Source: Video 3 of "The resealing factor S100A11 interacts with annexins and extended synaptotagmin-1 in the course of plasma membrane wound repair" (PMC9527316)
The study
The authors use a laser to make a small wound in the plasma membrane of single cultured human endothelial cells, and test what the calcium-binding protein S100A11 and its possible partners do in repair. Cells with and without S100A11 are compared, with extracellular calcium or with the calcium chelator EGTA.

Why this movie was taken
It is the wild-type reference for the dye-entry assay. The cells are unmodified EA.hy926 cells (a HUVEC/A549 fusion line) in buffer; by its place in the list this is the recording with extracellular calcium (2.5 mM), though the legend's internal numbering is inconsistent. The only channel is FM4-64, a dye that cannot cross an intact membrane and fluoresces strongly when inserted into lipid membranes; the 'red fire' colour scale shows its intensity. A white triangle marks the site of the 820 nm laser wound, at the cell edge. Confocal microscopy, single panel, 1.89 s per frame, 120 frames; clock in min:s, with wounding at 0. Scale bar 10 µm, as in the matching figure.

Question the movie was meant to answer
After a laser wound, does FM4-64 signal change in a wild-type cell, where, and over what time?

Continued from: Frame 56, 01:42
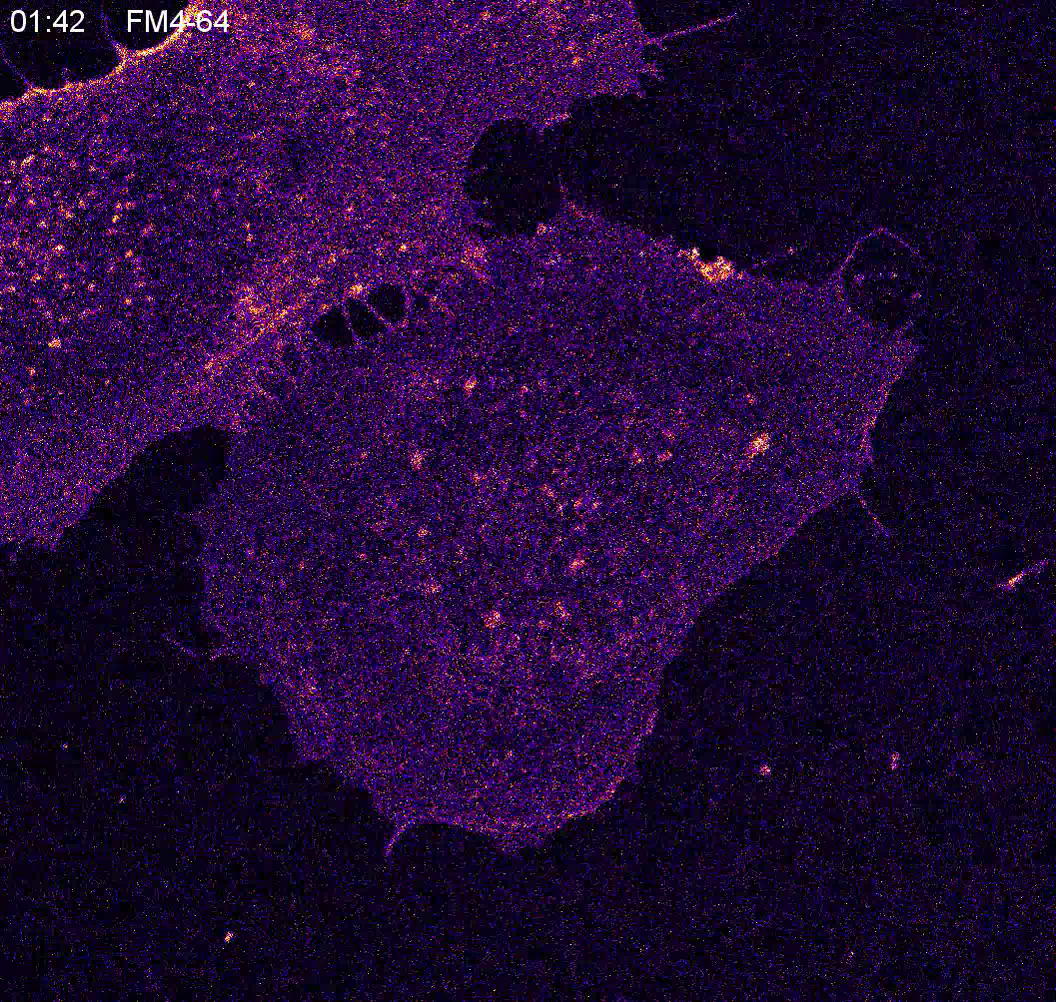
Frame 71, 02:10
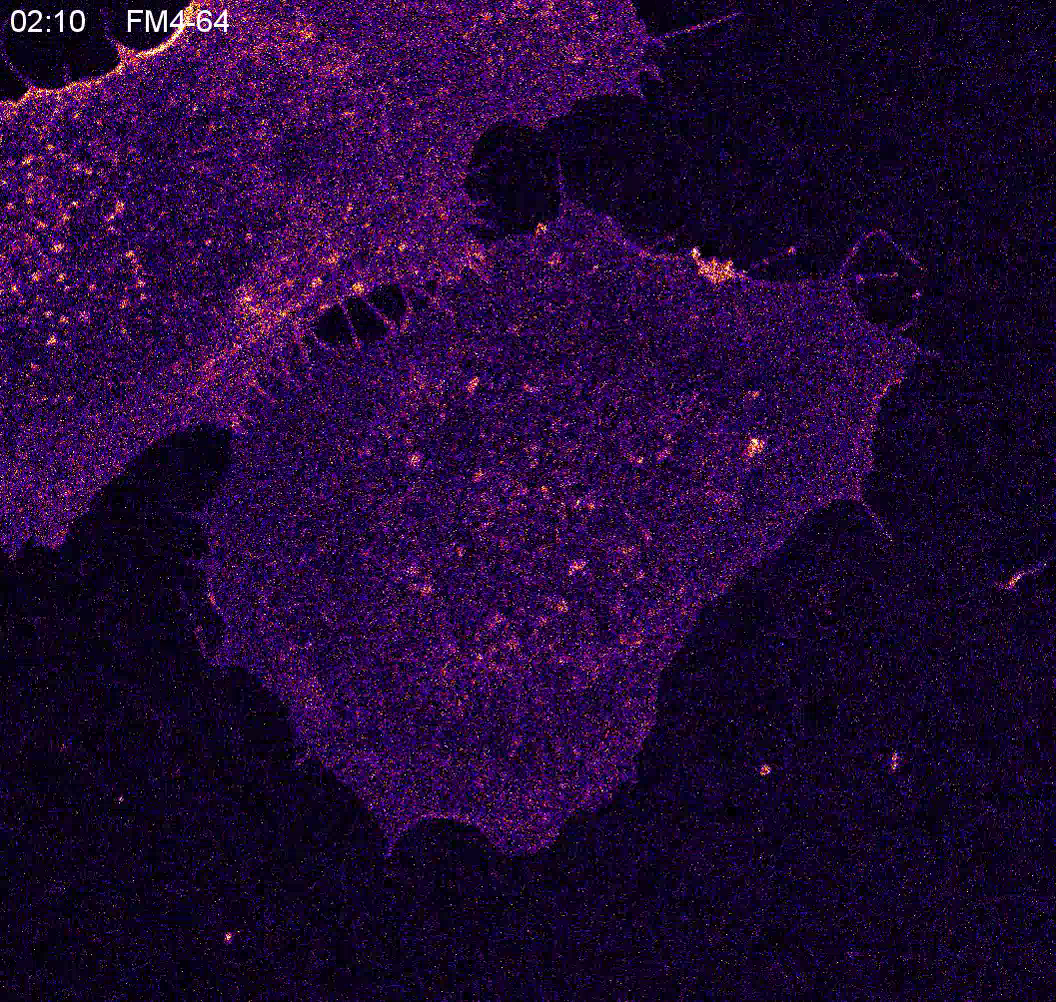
The cell keeps its repair site stable while its edges go on remodelling. More than two minutes after injury, the dye-rich cap and knob remain at the wound margin with no lasting change in size or brightness. The interior shows no progressive FM4-64 filling, so the breach is probably still closed to the dye, with the cap membrane neither visibly shed nor taken in.

The margin between the cap and the corner facing the neighbour draws in by roughly 1 µm. From that corner the short process lengthens along the gap, so a contact lost soon after wounding may be rebuilt; growth at this pace is what a filopodium would do. On the opposite flank, small openings form behind thin edge strands, and the bay at the far end deepens beside a bulging lobe. Local actin turnover and adhesion would explain this mixture.

The endosome-like puncta stay in their neighbourhoods with modest changes in brightness. The brightest one, stretched earlier, becomes more compact again by about 02:14, and none visibly travels to the cap.

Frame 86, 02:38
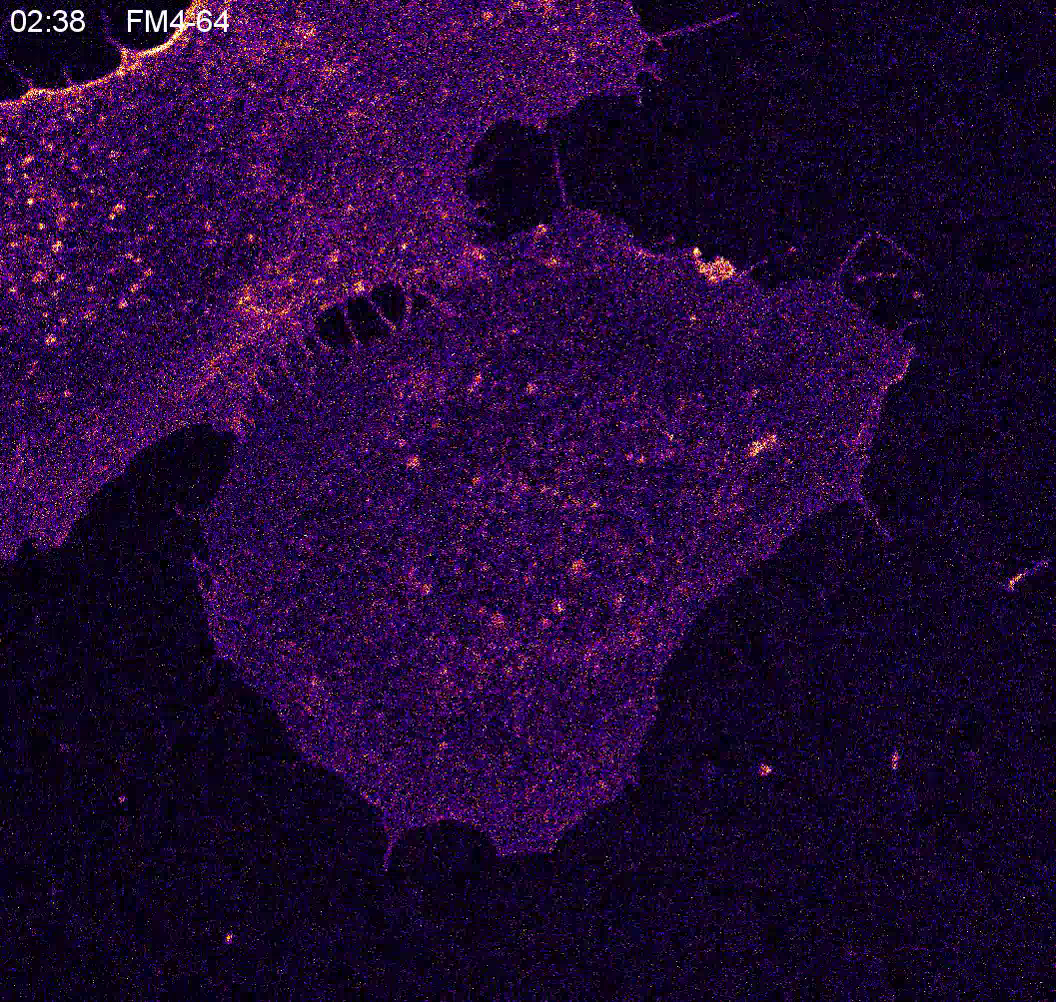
The cell keeps its repair cap in place while nearby edges continue to turn over. More than two and a half minutes after injury, the dye-rich cap and knob hold their position and brightness, and the interior still shows no FM4-64 filling, so a lasting, tight closure remains the best reading. The lamella just beside the cap, on the side away from the neighbour, draws in to form a small notch, but the cap is not dragged along or shed.

On the opposite flank, the openings behind the thin edge strands narrow and largely close by about 02:29, probably as lamella advances and merges with the strands. At the far end, the bay's corner retracts and leaves a longer fibre, while the adjoining lobe flattens. The process from the corner near the neighbour now spans most of the gap, probably to contact it.

The brightest endosome-like punctum stretches again, to about 3 µm from about 02:25, perhaps through tubulation, or because clustered vesicles separate; it does not approach the cap.

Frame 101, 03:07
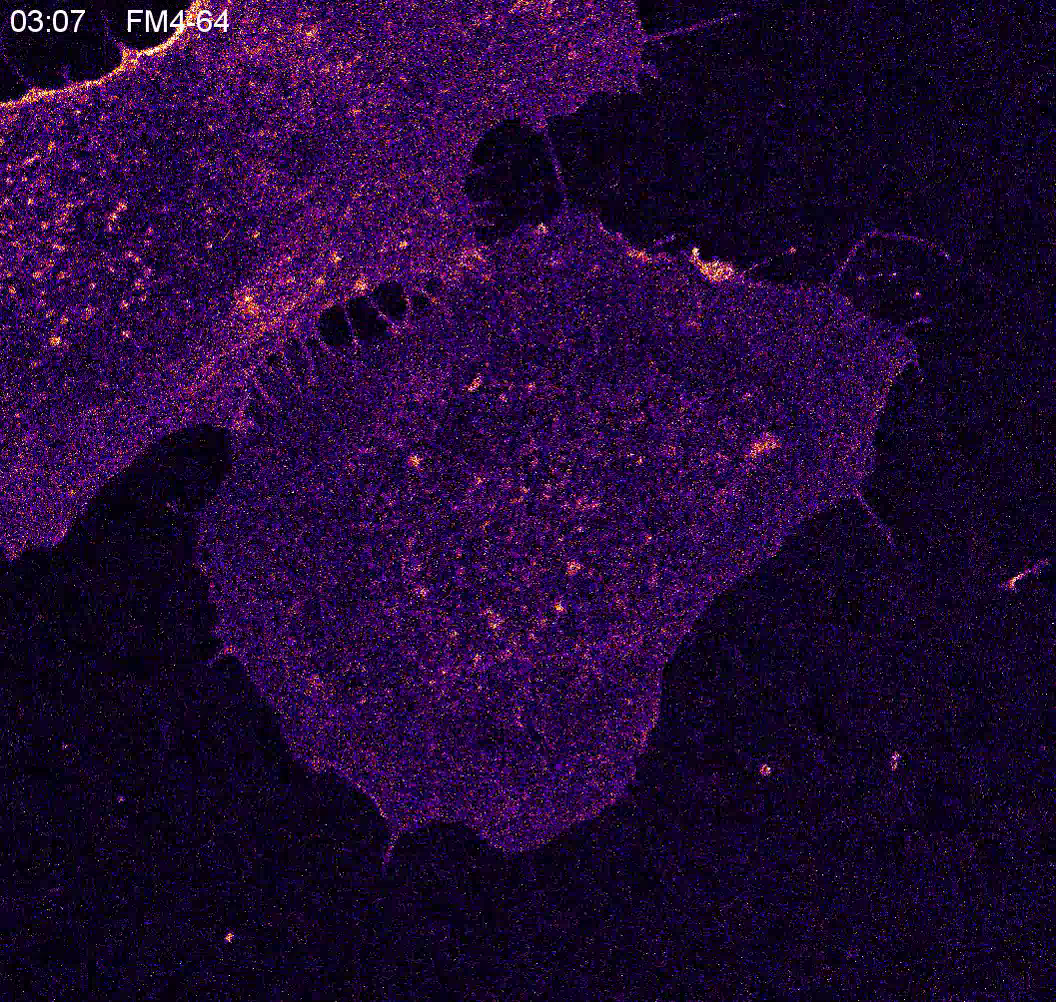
The cell still holds its repair cap and shows no sign of dye leaking inward. Three minutes after injury, the dye-rich membrane and its knob remain at the wound margin; the rounded lobe on the cap's outer face has sunk back, leaving it flatter, and no piece is seen to leave. FM4-64 still does not fill the interior, which supports lasting closure.

Toward the neighbour, the lamella beside the cap draws in by up to about 1 µm and gains a small labelled thickening, probably folded membrane. On the other side of the cap the notch only broadens into a straighter edge. The cap barely moves, so it may be anchored there, though adhesion and cortex are not labelled.

At the contact with the neighbour, slits between the strands gradually lengthen and open, reversing some of the earlier narrowing. Tension pulling the two edges apart between their remaining attachments would do this. The process from the nearby corner now appears to reach the neighbour. The elongated punctum stays put and does not visibly divide, which gives no further support to vesicles separating.

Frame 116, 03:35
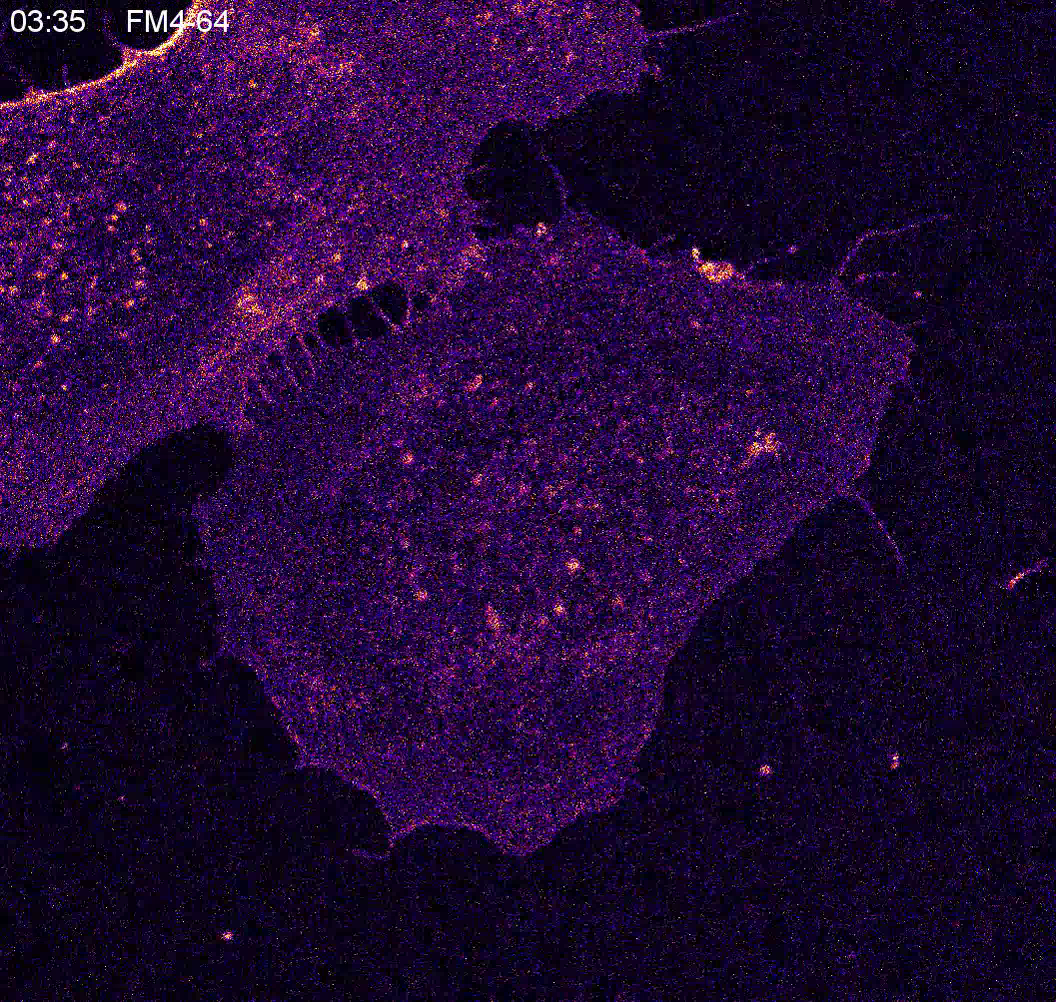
The cell ends this stretch with its repair cap intact while tension reshapes the unwounded margins. More than three and a half minutes after injury, the dye-rich cap and knob keep their position and brightness, and no FM4-64 fills the interior. Lasting closure remains likely, but this recording alone cannot show that calcium-dependent repair caused it. The small thickening toward the neighbour has faded, so that fold was probably transient.

Toward the far end, a bulge on the flank gives way to a bay between two pointed corners, and the flank beyond becomes more concave by about 1 µm. Actomyosin pulling the membrane inward between adhesion points would produce such arcs. On the other flank a thin process lengthens by about 2 µm while its base stays put, which fits outgrowth of a filopodium better than a fibre left by a retreating margin, unless its tip simply came into focus.

The process reaching the neighbour bends late in the interval and loses its link at the far end, perhaps because it begins to detach. The slits at the contact stay open, and the endosome-like puncta shift only locally, without gathering at the cap.

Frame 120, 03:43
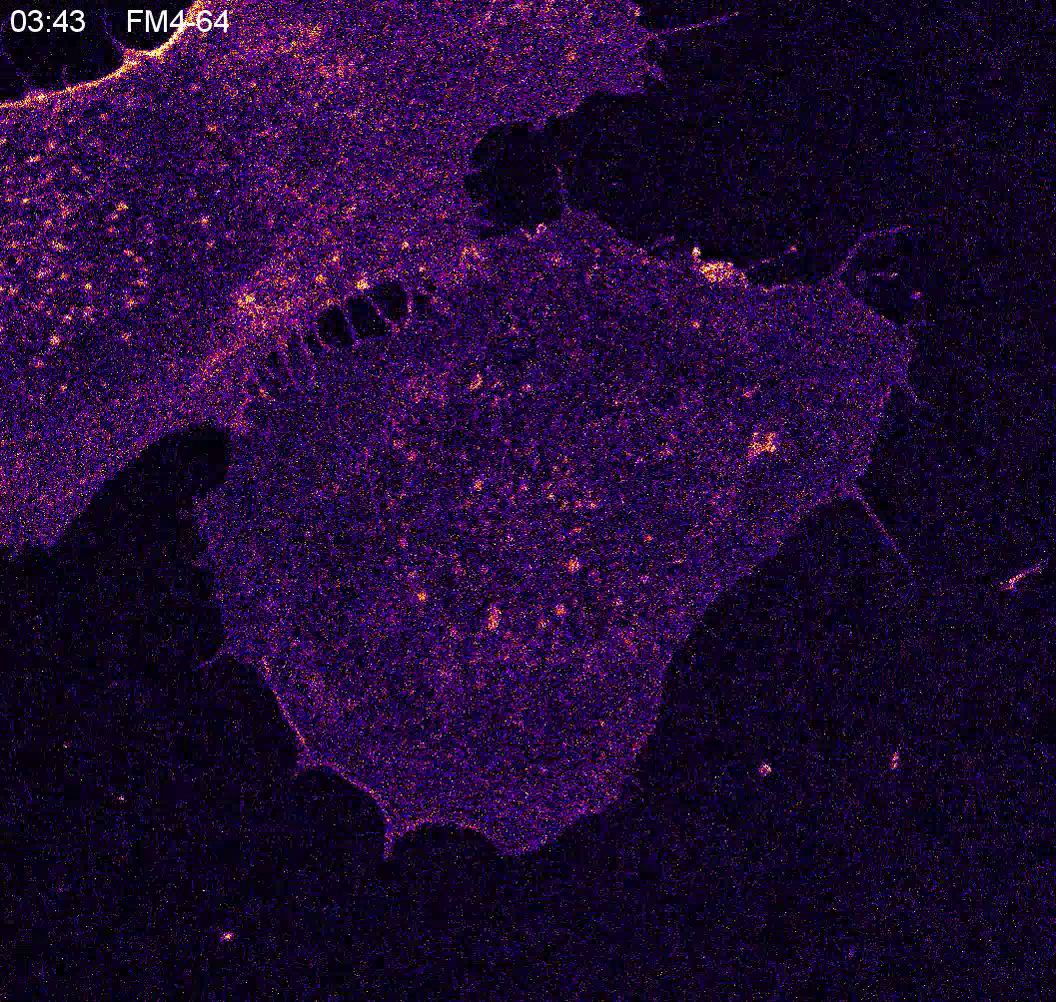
The cell finishes the recording with its repair cap in place. At 3 min 43 s the dye-rich membrane and its knob still sit at the wound margin with unchanged brightness, and FM4-64 has not filled the interior. For this wild-type cell, the dye response was therefore local and fast: it formed within seconds, faded around the wound over the next half minute, and left a persistent cap. That pattern fits prompt closure, but without an unrepaired cell in the same recording it does not prove it.

The process toward the neighbour straightens and shortens, so its contact there was probably weak and has let go, although a drop out of focus could also hide its tip. The concave flank at the far end gains a thin labelled rim over the last few frames, probably membrane folding as the cortex pulls inward, and the fibre at its pointed corner swings into line with the corner. The recently lengthened process on the opposite flank straightens. The endosome-like puncta shift only locally.

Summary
An intact plasma membrane keeps FM4-64 in its outer leaflet. A tear can admit the dye to internal membranes and, in calcium buffer, lets in the calcium that triggers repair in other cells. At -00:02 this endothelial cell had a faint, even label and endosome-like puncta. By 00:01 a patch about 10 µm long had brightened at the wounded edge. It spread until about 00:03, to some 20 µm of margin and 6 µm inward, and then faded gradually, to under half of its peak by 00:22 and about a quarter by 00:37. A focus about 3 by 2 µm formed within it by 00:05, was brightest from about 00:09 to 00:30, grew a lobe at 00:34, dimmed by about a fifth until 00:45, and persisted as a cap to 03:43. It is probably folded membrane or clustered vesicles, stained from outside, through the hole, or both. The deeper cytoplasm brightened only slightly and levelled off by about 01:20, with a smaller rise in the unwounded neighbour, so the cell probably closed or tightly restricted the breach within seconds to tens of seconds. The lamella beside the wound drew back 1–2 µm within about 12 s and then re-advanced; later edge retraction, protrusion and fibres probably reflect ordinary actomyosin and adhesion turnover.

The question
Yes: FM4-64 signal changes in this wild-type cell, and the wound response stays at the wounded edge. It rises within one 1.89 s frame (00:00 to 00:01), gathers into a focus by 00:05, peaks there by about 00:09, and after the dimming to 00:45 stays steady to 03:43, while the surrounding patch fades. The frames at -00:02, 00:03, 00:22 and 03:43 show the contrast.

The movie answers where and when clearly, but whether the signal is entry or repair only partly, because dye crossing a hole and dye in accumulated outward-facing membrane look alike here. The paper's companion recordings help. In the wild-type cell listed next, by its place the EGTA condition, and in the cell lacking S100A11 with calcium, dye keeps filling the interior to the end, to roughly two and nearly five times the starting level. That supports the calcium reading of this movie and shows that an unsealed wound is detectable. The EGTA cell also forms bright foci at its wound, so the focus alone does not report sealing; the fading patch and unfilled interior are the better evidence. Each condition is one cell here, so differences in wound size cannot be excluded.

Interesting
First, the broad early patch fades over about 30 s although dye remains outside, whereas in the EGTA recording the signal near the wound keeps rising. Supply has probably stopped, and dye then spreads to other membranes or a local swelling collapses. I am confident of the fading but not its cause; faster z-stacks with separate plasma membrane and ER markers would distinguish these.

Second, the cap barely moves while the lamella toward the neighbour retracts by about 1 µm (02:38 to 03:07), and it is not visibly shed or internalised. In other cells, damaged membrane is often removed after sealing, with ANXA2 and S100A11 supporting the actin needed to excise it (PMC6802926); here any such step must come later than four minutes or be too small to see. Actin or adhesions may anchor the cap. I am moderately sure it is held; imaging actin and paxillin, then inhibiting actin assembly, would test this, and longer recording would show its fate.

Third, the strand joining the cell to its neighbour comes free at about 00:15, just as the margin beside the wound draws back, and regrows to span the gap by about 02:25 to 02:50 before shortening again. Slits at the contact also open late, from about 02:38. Wound calcium could raise contractility and strain the junction, but ordinary turnover is as likely, especially for the late changes. Confidence in a wound link is low; unwounded pairs, a calcium reporter and myosin inhibition would test it.

